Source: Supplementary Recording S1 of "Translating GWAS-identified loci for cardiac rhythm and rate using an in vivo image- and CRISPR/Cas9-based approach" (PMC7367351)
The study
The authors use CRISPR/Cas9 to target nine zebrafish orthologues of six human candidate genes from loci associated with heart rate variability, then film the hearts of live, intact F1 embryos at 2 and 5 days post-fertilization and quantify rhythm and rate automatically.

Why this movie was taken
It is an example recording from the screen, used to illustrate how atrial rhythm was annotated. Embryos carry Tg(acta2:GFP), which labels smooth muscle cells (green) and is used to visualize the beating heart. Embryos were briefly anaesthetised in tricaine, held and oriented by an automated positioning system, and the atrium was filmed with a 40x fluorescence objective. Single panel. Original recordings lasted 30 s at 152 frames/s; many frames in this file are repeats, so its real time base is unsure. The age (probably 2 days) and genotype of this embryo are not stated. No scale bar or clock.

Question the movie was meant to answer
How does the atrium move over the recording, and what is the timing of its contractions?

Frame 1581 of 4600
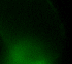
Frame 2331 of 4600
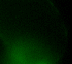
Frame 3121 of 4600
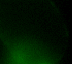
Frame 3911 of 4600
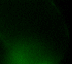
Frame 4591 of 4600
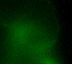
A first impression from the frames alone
Restart is abrupt and slightly faster than the starting rate, unlike the gradual entry into arrest. The first intervals after the arrest are about 41 and 40 frames, then about 39. That compares with about 41 at the beginning and 50-62 just before the stop. The exit therefore does not retrace the entry, since there is no run of long intervals that shorten over many beats. A slow, smooth recovery of the same suppressing influence should produce a visible warm-up. The asymmetry suggests an inhibition that was lifted abruptly, or a pacemaker with two stable states (silent and firing) and hysteresis between them. A switch to another leading pacemaker site is also possible.

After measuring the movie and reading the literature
Stopped fish heart restarts almost at full speed
In one filmed zebrafish embryo the heart slowed over about 13 seconds, stopped for about 14 seconds, and restarted at almost full rate, settling within two to three beats about 7% faster than when filming began; why it stopped and restarted is not known.

One arrest in one embryo is the whole sample, and the tests that would reveal its cause (electrical mapping, pacing during arrest, a second arrest) cannot be run on this film. What can be seen is that the heart's stop and restart are not mirror images. Intervals lengthen unevenly from about 41 frames to 54 and finally 62. Then no beat occurs for 2111 frames, about 14 s at the stated 152 frames/s. The time base is plausible, since 221-237 bpm lies within the paper's 2-day distribution. The first interval on return is 42.6 frames, then 39.6, 38.8 and a steady 38.6. The first reader's observation stands with two amendments: a warm-up exists but is over in two to three beats, and the starting rate is not a secure baseline because slowing begins early in the film.

The main artefacts fail. A 12.985-frame brightness flicker keeps its phase across the arrest and restart, so lost slow beats are excluded unless the cut is near a multiple of 13 frames. Synthetic films recover a slow warm-up when one is put in, although real timing scatter is larger than in that test. During the arrest the tissue moves by at most about 1% of a beat.

The interpretation is only partly supported. A slow recovery that retraces the entry is ruled out for this event. The mechanism is untested. Jumps at both ends fit a pacemaker with silent and firing modes, but also an influence that builds slowly and clears fast. A new pacemaker site has little support: regional lags are mixed in sign. Yet beat shape after the arrest differs slightly more from the early beats (0.985) than late pre-arrest beats do (0.997), so it is not excluded. Genotype, age and drug state are unknown, and embryos had just been in tricaine.

Neither companion movie has an arrest. In Fig. 2, read by eye, 3 of 3 enlarged arrests restart near full rate, but the one enlarged pause warms up over about six beats, and the two 5-day arrests show no slowing beforehand. The asymmetry is therefore not shown to be general.

The behaviour is of a known kind. Drug-blocked isolated zebrafish hearts alternate pauses with bursts faster than baseline, and single mouse pacemaker cells fall silent for 16-29 s and restart regular firing. What remains new is modest: a beat-by-beat record of entry and exit in one intact embryo. A single pacing pulse during an arrest would separate bistability from ongoing inhibition.

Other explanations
1. Suppression from outside the heart that is removed quickly (cholinergic tone, tricaine carry-over, handling, flow, temperature), about 0.25. For: 1 min in tricaine before positioning, and the rate is falling early in the film. Against: no recorded change at frame 4040. Functional vagal control at 2 dpf is doubtful (background knowledge, not tested).
2. Stretch restart: the atrium fills and dims slowly in the arrest, and stretch affects zebrafish rate (citing others), about 0.06 alone. It may add to the higher rate. Against: by eye the drift had mostly levelled off before the restart.
3. Sinoatrial exit block with the pacemaker still firing, about 0.06. Against: progressive slowing and no dropped-beat pattern. Not excluded without electrical recording.
4. New leading pacemaker site, about 0.06. For: the slightly larger shape change after the arrest and scattered local lags up to 2 frames. Against: the lags are mixed in sign and show no coherent shift. The view and 8-frame sampling cannot exclude a shift.
5. Editing or missing frames, about 0.02. Against: flicker phase is preserved, except for a cut near a multiple of 13 frames.

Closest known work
NEAREST: PMC8919049 (opened at matching passages). Isolated zebrafish hearts with I_f, I_Ca,T and RyR blocked alternate pauses (9.6 s) with bursts (8.8 s) faster than baseline (221 vs 149 bpm). Same: long pause, then faster-than-before beating. Differs: drug block, isolated hearts, repeated bursts. Left as new: one beat-by-beat record of entry and exit in one intact embryo.
PMC7641277 (opened): mouse SAN cells hyperpolarise progressively, stop for 16 s (wild type) or 29 s (cAMP-insensitive HCN4), then restart regular firing; HCN4 gating shows hysteresis. Differs: single mouse cells.
PMC5830425 (opened): HCN4-knockdown mice show recurrent sinus pause, and under vagal stimulation complete pause with delayed recovery. Differs: nerve-driven, mouse.
PMC9642998 (opened): sinus arrest in adult zebrafish dnajb6b mutants; no restart dynamics in the passages read.
PMC9281569 (opened by keyword): zebrafish HCN4 channels; no match for arrest or pause.
PMC7367351 (opened): source paper.

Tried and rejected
- Splice or lost warm-up frames: rejected by flicker phase, except a cut near a multiple of 13 frames.
- Rhythmic wiggle in raw arrest brightness: aliased whole-image flicker, not small beats; at most 1.1% of a beat remains.
- Sampling error from every 8th frame: synthetic SD about 0.16 frames, an optimistic bound.
- New activation origin: no coherent lag shift, but scattered lags up to 2 frames and a slightly larger shape change after the arrest, so unsupported rather than excluded.
- Generality of the asymmetry: not upheld by Fig. 2, where the two enlarged 5 dpf arrests lack a slow entry and the pause warms up gradually.
- Searches for cardiac bistability and heartbeat onset found no direct match. The autonomic search found no zebrafish test of vagal timing. Tricaine papers were seen only as openings.

